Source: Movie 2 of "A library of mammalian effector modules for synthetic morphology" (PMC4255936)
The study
The authors build tetracycline-inducible genes meant to control adhesion, locomotion, fusion, proliferation or elective cell death, and test each one in T-REx-293 cells, a human embryonic kidney (HEK) line that stably expresses the tetracycline repressor.

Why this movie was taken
It is a control for the tests of the locomotion module (Crk-II). The cells are wild-type T-REx-293, with no effector module and no tetracycline. In a scratch assay, cells are grown to about 90% confluence, a strip of the layer is removed, and the cells on both sides of the bare zone are filmed. Single panel, grey transmitted-light image (judged from the frames), no fluorescent marker. LumaScope 500, 20x objective, 37°C, 5% CO2. One image every 10 min for 12 h (72 frames); the time between scratching and the first frame is not stated for this movie. No clock or scale bar is printed; the paper says the field is 1 mm across.

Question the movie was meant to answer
How do unmodified, untreated cells at the edges of a scratch behave over 12 h, and how far, if at all, do they move?

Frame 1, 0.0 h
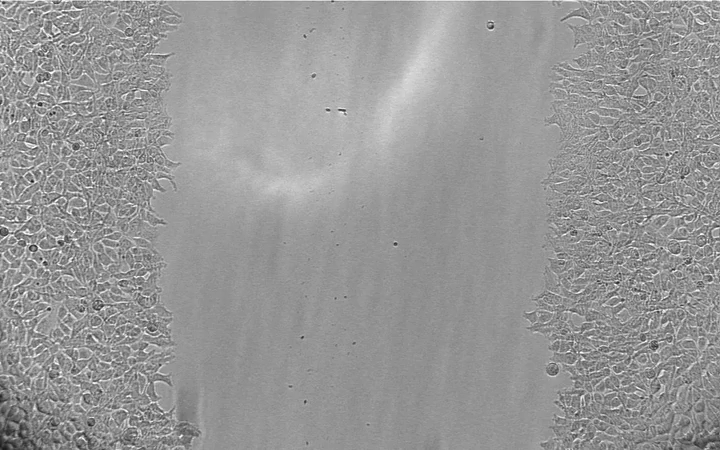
Two sheets of T-REx-293 cells face each other across a strip cleared of neighbours. These human embryonic kidney cells are adherent and epithelial-like, though other work shows HEK cultures also carry some neuronal traits and cohere only moderately. In scratch assays generally, losing contact on one side lets an edge cell polarise: Rac-driven actin polymerisation pushes out a lamellipodium, integrins grip the substrate, and myosin pulls the body forward. Crk-II, the locomotion module, is an adaptor that links adhesion signalling through p130Cas to the Rac activator DOCK180 (PMC12071665). Here the inducible extra copy is absent, so any Crk-II is only what the cells make themselves, and the movie measures baseline motility, plus whatever division and spreading add.

The layers are nearly confluent, with polygonal and spindle-shaped cells packed together and a few small openings between them. Scattered round, refractile cells could be mitotic or dying; one frame cannot separate these. The gap is about half a millimetre wide, many cell diameters, and holds almost no cells. Edge cells are attached and spread, and several reach into the gap with tapered, pointed processes, so the margin is ragged. They have probably had some time to respond since scratching, although some points may be cells stretched or left behind by the scrape. Whether these processes produce net advance is still open.

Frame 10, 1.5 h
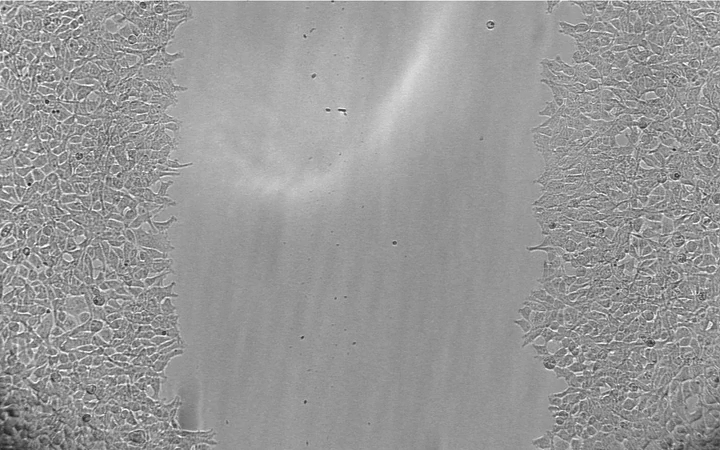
Both sheets are starting to creep into the gap. Debris on the bare surface stays put while the margins advance roughly 10–20 µm each in 1.5 h, about one cell width or less, so unmodified cells do have baseline motility. Edge cells keep changing their pointed processes: hooked ones shorten or reshape, and new tapered ones reach out on both sides. This argues against most points being mere scraping remnants and fits cycles of actin-driven protrusion, adhesion and retraction, of which only a fraction yields net advance.

The cells move as a connected, uneven front, with none leaving alone. Behind parts of the front, cells lengthen toward the gap, probably because leaders pull on them through cell–cell contacts, though they may also be crawling themselves. A curled clump at one margin flattens and extends, probably by re-adhering and spreading. Spreading may therefore account for part of the early advance, and division's contribution cannot yet be judged.

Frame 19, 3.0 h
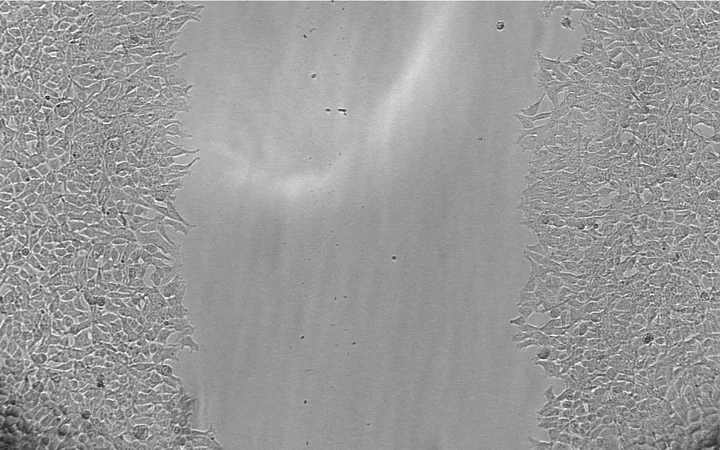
Both sheets keep advancing at about the same slow pace, roughly another 10–15 µm per side in 1.5 h, or near 8 µm/h. Initial spreading alone would tend to fade, so this steadiness favours sustained baseline crawling, though it does not exclude continued stretching.

The advance is led by small groups. On the left margin, neighbouring edge cells draw out into a broad-based, pointed wedge that holds its forward position over the last half hour or so, which suggests that its tips have anchored through integrin adhesions. Similar tapered cells lead on the opposite side. Openings appear just behind several leaders, where thin bridges still join the cells. One link fails: in a bay at the upper right, an elongated edge cell lets go of the sheet by about 2.4 h, shortens and turns rough and rounded, and sits alone at 3.0 h. Losing contact has not made it crawl away; it may be recoiling or in poor health.

Near the left front, a cell rounds up at about 2.2–2.4 h and becomes two small round cells by 2.5 h, which then flatten, so proliferation already adds cells at the margin. The dark, rounded body that lay just off the lower right margin at the start now rides on that margin; it could be a dying or loosely attached cell.

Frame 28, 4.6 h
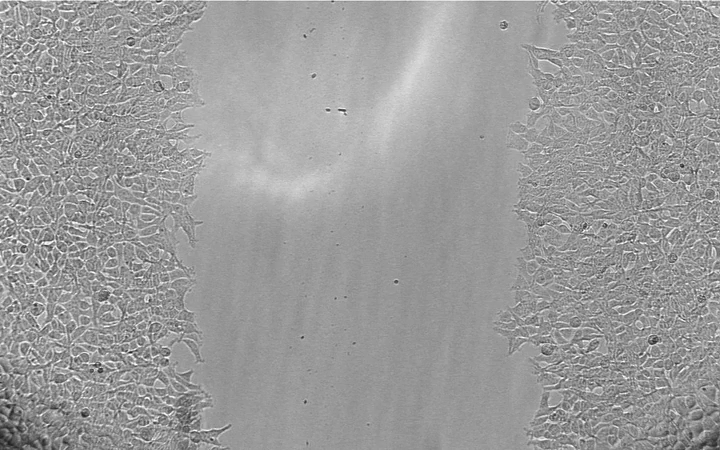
Both sheets continue their slow collective advance, gaining roughly 10–20 µm per side in 1.6 h, so baseline crawling has neither faded nor accelerated. This sustained pace further weakens initial spreading as the main cause.

Leaders do not simply pull straight ahead. On one margin, the wedge loses contact with a neighbour by 3.5 h, leaving a bay, and its lead cells bend and lengthen along the edge with little forward gain. By 4.4–4.6 h they put out a new process into the gap while neighbours partly close the bay behind. The anchored tip inferred earlier was thus temporary; adhesions probably turn over as the cells re-aim. A lower, arched leader creeps forward more steadily, staying joined to the sheet around an opening.

On the opposite margin, a multi-pointed group makes one of the larger gains. The isolated cell in the upper bay does not travel on its own: by about 3.5 h it touches cells at the bay's edge, elongates and becomes part of the margin again. Separation is therefore reversible here, probably because the cell could re-form contacts with neighbours spreading toward it. The dark, rounded body persists, which makes ordinary mitosis less likely, though its fate remains unclear.

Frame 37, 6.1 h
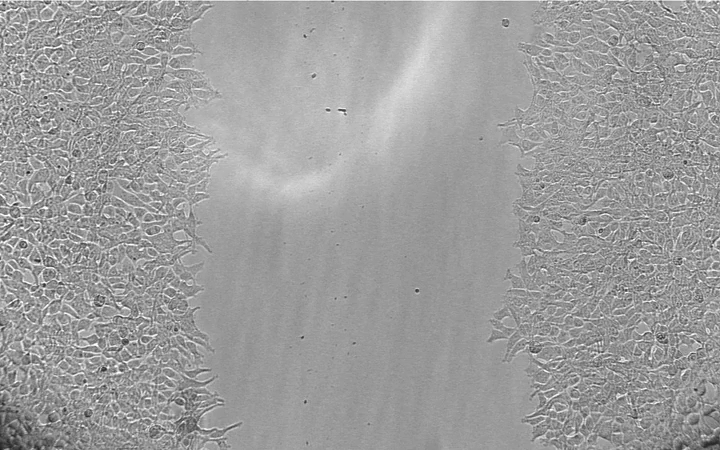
Followers are now catching up with leaders, so the sheets gain ground by filling bays as well as by pushing tips outward. Behind the arched leader, an open bay at 5.1 h narrows by 5.4 h and is largely occupied soon after. The former wedge's trailing tip meets a neighbour at about 5.4 h, enclosing a small hole, and by 6.1 h the group sends a new process into the gap. On the opposite margin, a deep bay fills with cells while the leaders beside it barely advance.

Many tips gain about 10–25 µm in 1.5 h, so the baseline pace persists. The infilling suggests that cells behind the edge crawl or spread into free space, perhaps guided by tension through cell–cell contacts. Thinning still contributes, because openings appear deeper in the sheet among elongated cells. No cell clearly escapes alone. Division probably supplies some infilling cells too: just behind the left margin, a round cell at 5.6 h is replaced by a touching pair of small cells by 5.7 h, which then flatten.

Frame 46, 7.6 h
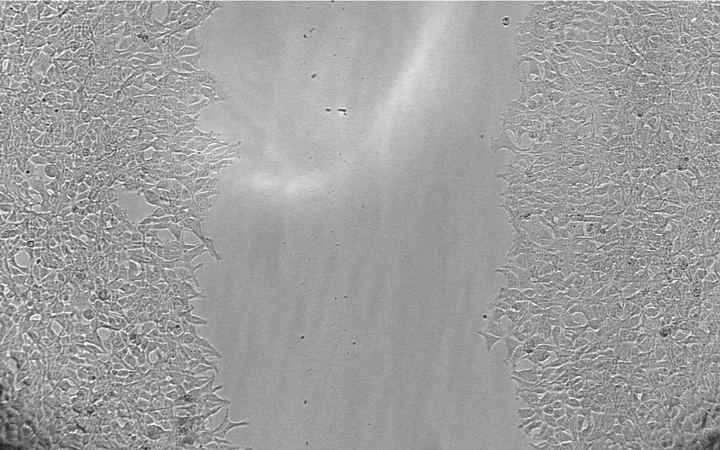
The left sheet is being stretched faster than its followers can fill in, and it tears behind the front. Behind the former wedge, cells look broad and drawn out by 6.8 h. An opening appears there by 7.1 h and grows to roughly 50 µm by 7.4 h, then changes little. Cells between it and the margin lengthen into strands running to the wedge's long leading process, whose tip gains only about 10–15 µm. This pattern fits traction pulling moderately cohesive contacts apart, though loss of a weakly attached cell could have started the hole. Thinning thus contributes more here than the earlier infilling suggested.

The opposite sheet stays largely continuous and advances about 10–30 µm, its pointed group still tethered by thin bridges, so the baseline pace continues and no cell clearly escapes.

Near the left margin, a round cell at 6.6 h gives way to two small round cells side by side by 6.8 h, probably a division. A larger rounded body nearby at 6.1 h also resolves into two cells by 6.6 h, but it may have been two overlapping cells. Proliferation may therefore keep adding cells to the front.

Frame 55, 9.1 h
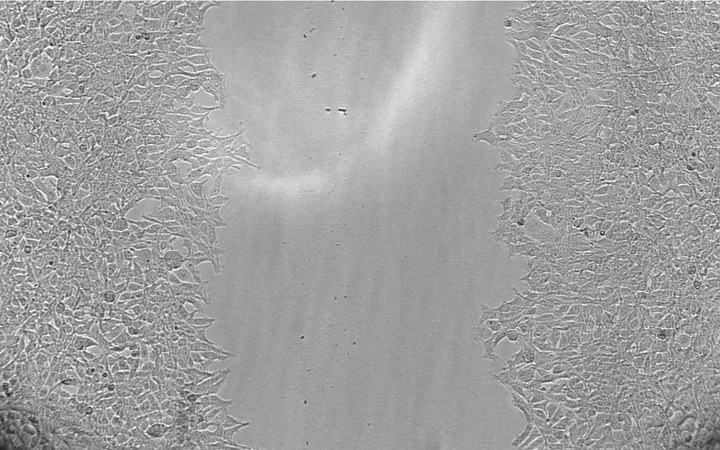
The two fronts keep crawling, but advance now depends on which cells are leading. On the left, the former wedge's leader stalls, its tip gaining 10 µm or less, while a cell nearer the top extends a long process from about 8.1 h. Tips higher up and lower down gain about 15–25 µm. On the right, a pointed tip moves about 20 µm, reaching a fixed particle, and the margin above also advances; the multi-pointed group reshapes around an open bay without clear gain. Bays deepen beside these leaders, so traction and weak coupling probably redistribute cells along the front.

The tear behind the stalled leader narrows but stays open, as nearby cells lengthen around it; tension may have eased there as the leader stalled. The right sheet remains more continuous: a smooth patch just behind its margin keeps a faint cell texture that bare substrate lacks, so it is probably a broad, thinly spread cell. That sheet may be covering ground partly by flattening.

By 8.5 h, a large round cell sits below the tear and stays round to 9.1 h. It may be mitotic or swelling before death. No cell clearly escapes alone.

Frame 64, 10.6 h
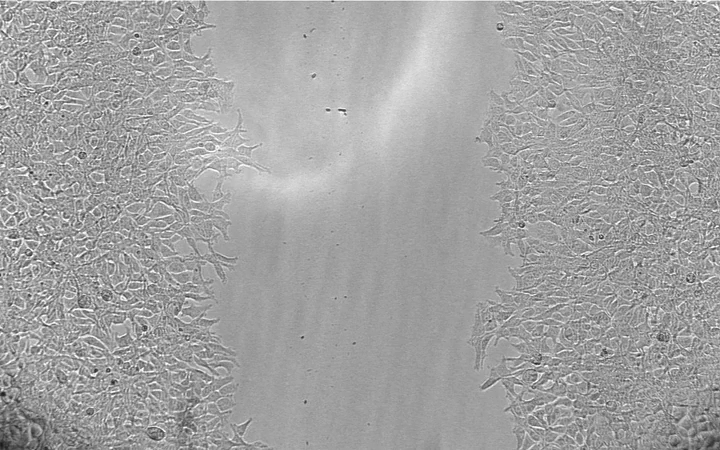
The sheets keep crawling at the baseline pace, many edges gaining about 10–25 µm, while some gaps behind leaders are repaired. On the left, the long-lived tear shrinks and fills by about 9.8 h, so it was a temporary loss of cohesion: neighbours probably spread across it and re-formed contacts. The hole near the upper left margin also largely fills, but a smaller opening closer to the former wedge's leader stays open, so repair is local. A lower left edge cell still pulls forward on narrow connections, opening a new bay behind it.

The right pointed tip pushes about 15 µm past the particle by 9.5 h, then is pulled back by 9.6 h while cells above catch up. The particle afterwards sits on the tip and shifts with it, so the cell has probably gripped it, and protrusion is being cancelled by contraction. The multi-pointed group stretches along the edge beside its open bay, so protrusion does not always aim across the gap.

The large round cell below the former tear loses its shape by about 9.5 h; its fate is unclear. The upper right margin has reached a dark round body that has hovered in about the same place since the start. It lacks protrusions and is probably a dead or loosely attached cell, not a migrating escapee.

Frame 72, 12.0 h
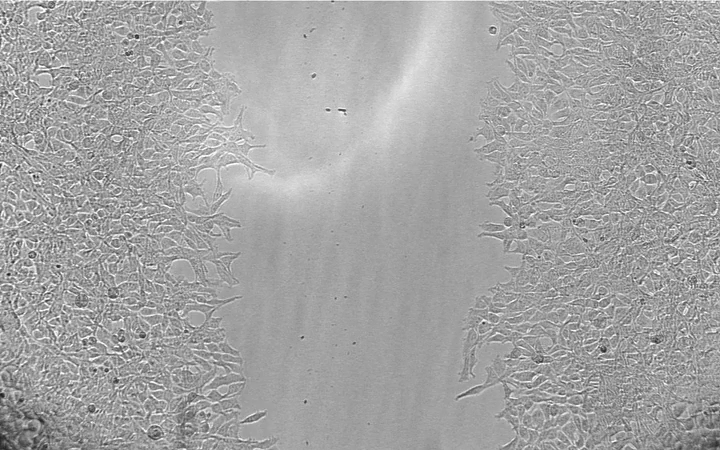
A single spindle-shaped cell now appears to leave the left sheet. The lower left leader that was pulling on narrow connections loses most of its contact by about 11.2 h, and its body stays just ahead of the margin to 12.0 h, with its rear tip still beside the sheet. Its tethers probably gave way under traction, though a very thin one could remain unseen. It barely moves on, so losing neighbours did not make it fast; the cell that separated on the right near 2.4 h did not migrate away either.

Other edges keep the slow pace. A lower right spindle cell reaches about 35 µm farther on a narrow connection, and a left process gains roughly 25 µm, while the former wedge's leader gains under 10 µm. New holes open behind two left leaders by about 11.5 h and persist, so stretching still outpaces infilling locally. The particle gripped by the right pointed tip has been carried several micrometres farther into the gap, with small reversals, so that process is still extending and contracting in turn.

After 12 h roughly 350 µm remains bare: unmodified cells advance collectively but do not close the gap.

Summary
Wild-type T-REx-293 cells bordering a scratch creep into free space as two connected, ragged sheets. Edge cells repeatedly extend and withdraw tapered processes, presumably through actin protrusion and integrin adhesion, and only part of this activity becomes net advance. At 0 h the gap is about 530 µm wide and the edge cells are already spread. By 3.0 h both margins have advanced, led by small pointed groups. One right edge cell separates at about 2.4 h, rounds, and rejoins the margin by about 3.5 h. From about 4.6 to 6.1 h leaders re-aim while followers fill bays.

Around 7 h the left sheet opens behind the former wedge, and by about 9.8 h neighbours have filled that hole. New holes form by 11.5 h. Traction and moderate cohesion therefore probably compete along the front. A spindle-shaped left cell appears to separate by about 11.2 h but stays near the margin. Probable divisions near the left margin yield pairs at about 2.5, 5.7 and 6.8 h, so crawling, stretching and proliferation may all contribute. At 12.0 h about 350 µm remains bare.

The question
Unmodified, untreated edge cells do move, but slowly and mostly together. From 0 to 12.0 h, each margin advances roughly 90 µm on average, or about 7–8 µm/h. The gap narrows by about one third and never closes. Some tips gain over 100 µm, while parts of the upper left margin barely advance after 6.1 h.

The movie answers the question clearly for margin behaviour and approximate displacement in this field. It answers only partly for individual cell motility, because stretching and division also move the margin and few cells can be tracked. One field cannot show variation between cultures. The companion field of wild-type cells with tetracycline closes by about the same amount (roughly 190 µm), so the drug alone does not obviously change this baseline; the module's effect needs its own movie.

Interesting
1. The fronts slow mildly. The gap closes at about 17–18 µm/h in the first 4 h but about 13–14 µm/h in the last 4 h, so early spreading may contribute more than a steady pace would suggest. Confidence is moderate, because the margins are ragged and this is one field. Area measurements in replicate fields, with and without a proliferation inhibitor, would test this.

2. Holes open behind leaders and some refill, suggesting that traction transiently exceeds cell–cell cohesion. I am confident in the opening and refilling, but less so in the cause, since cell loss could also start a hole. Traction-force imaging with labelled junctions, mild myosin inhibition, or raised cadherin expression would help distinguish these.

3. Neither separated cell travels far: one rounds and rejoins within about an hour, and the other barely moves on. The multi-pointed right group also turns along the margin. Persistence across the gap may therefore depend on guidance from neighbours. Confidence is low, with only two separations, each followed for about an hour, and the first cell may have been unhealthy. Tracking nuclei of sparse and edge cells for longer would compare their speed and directionality.

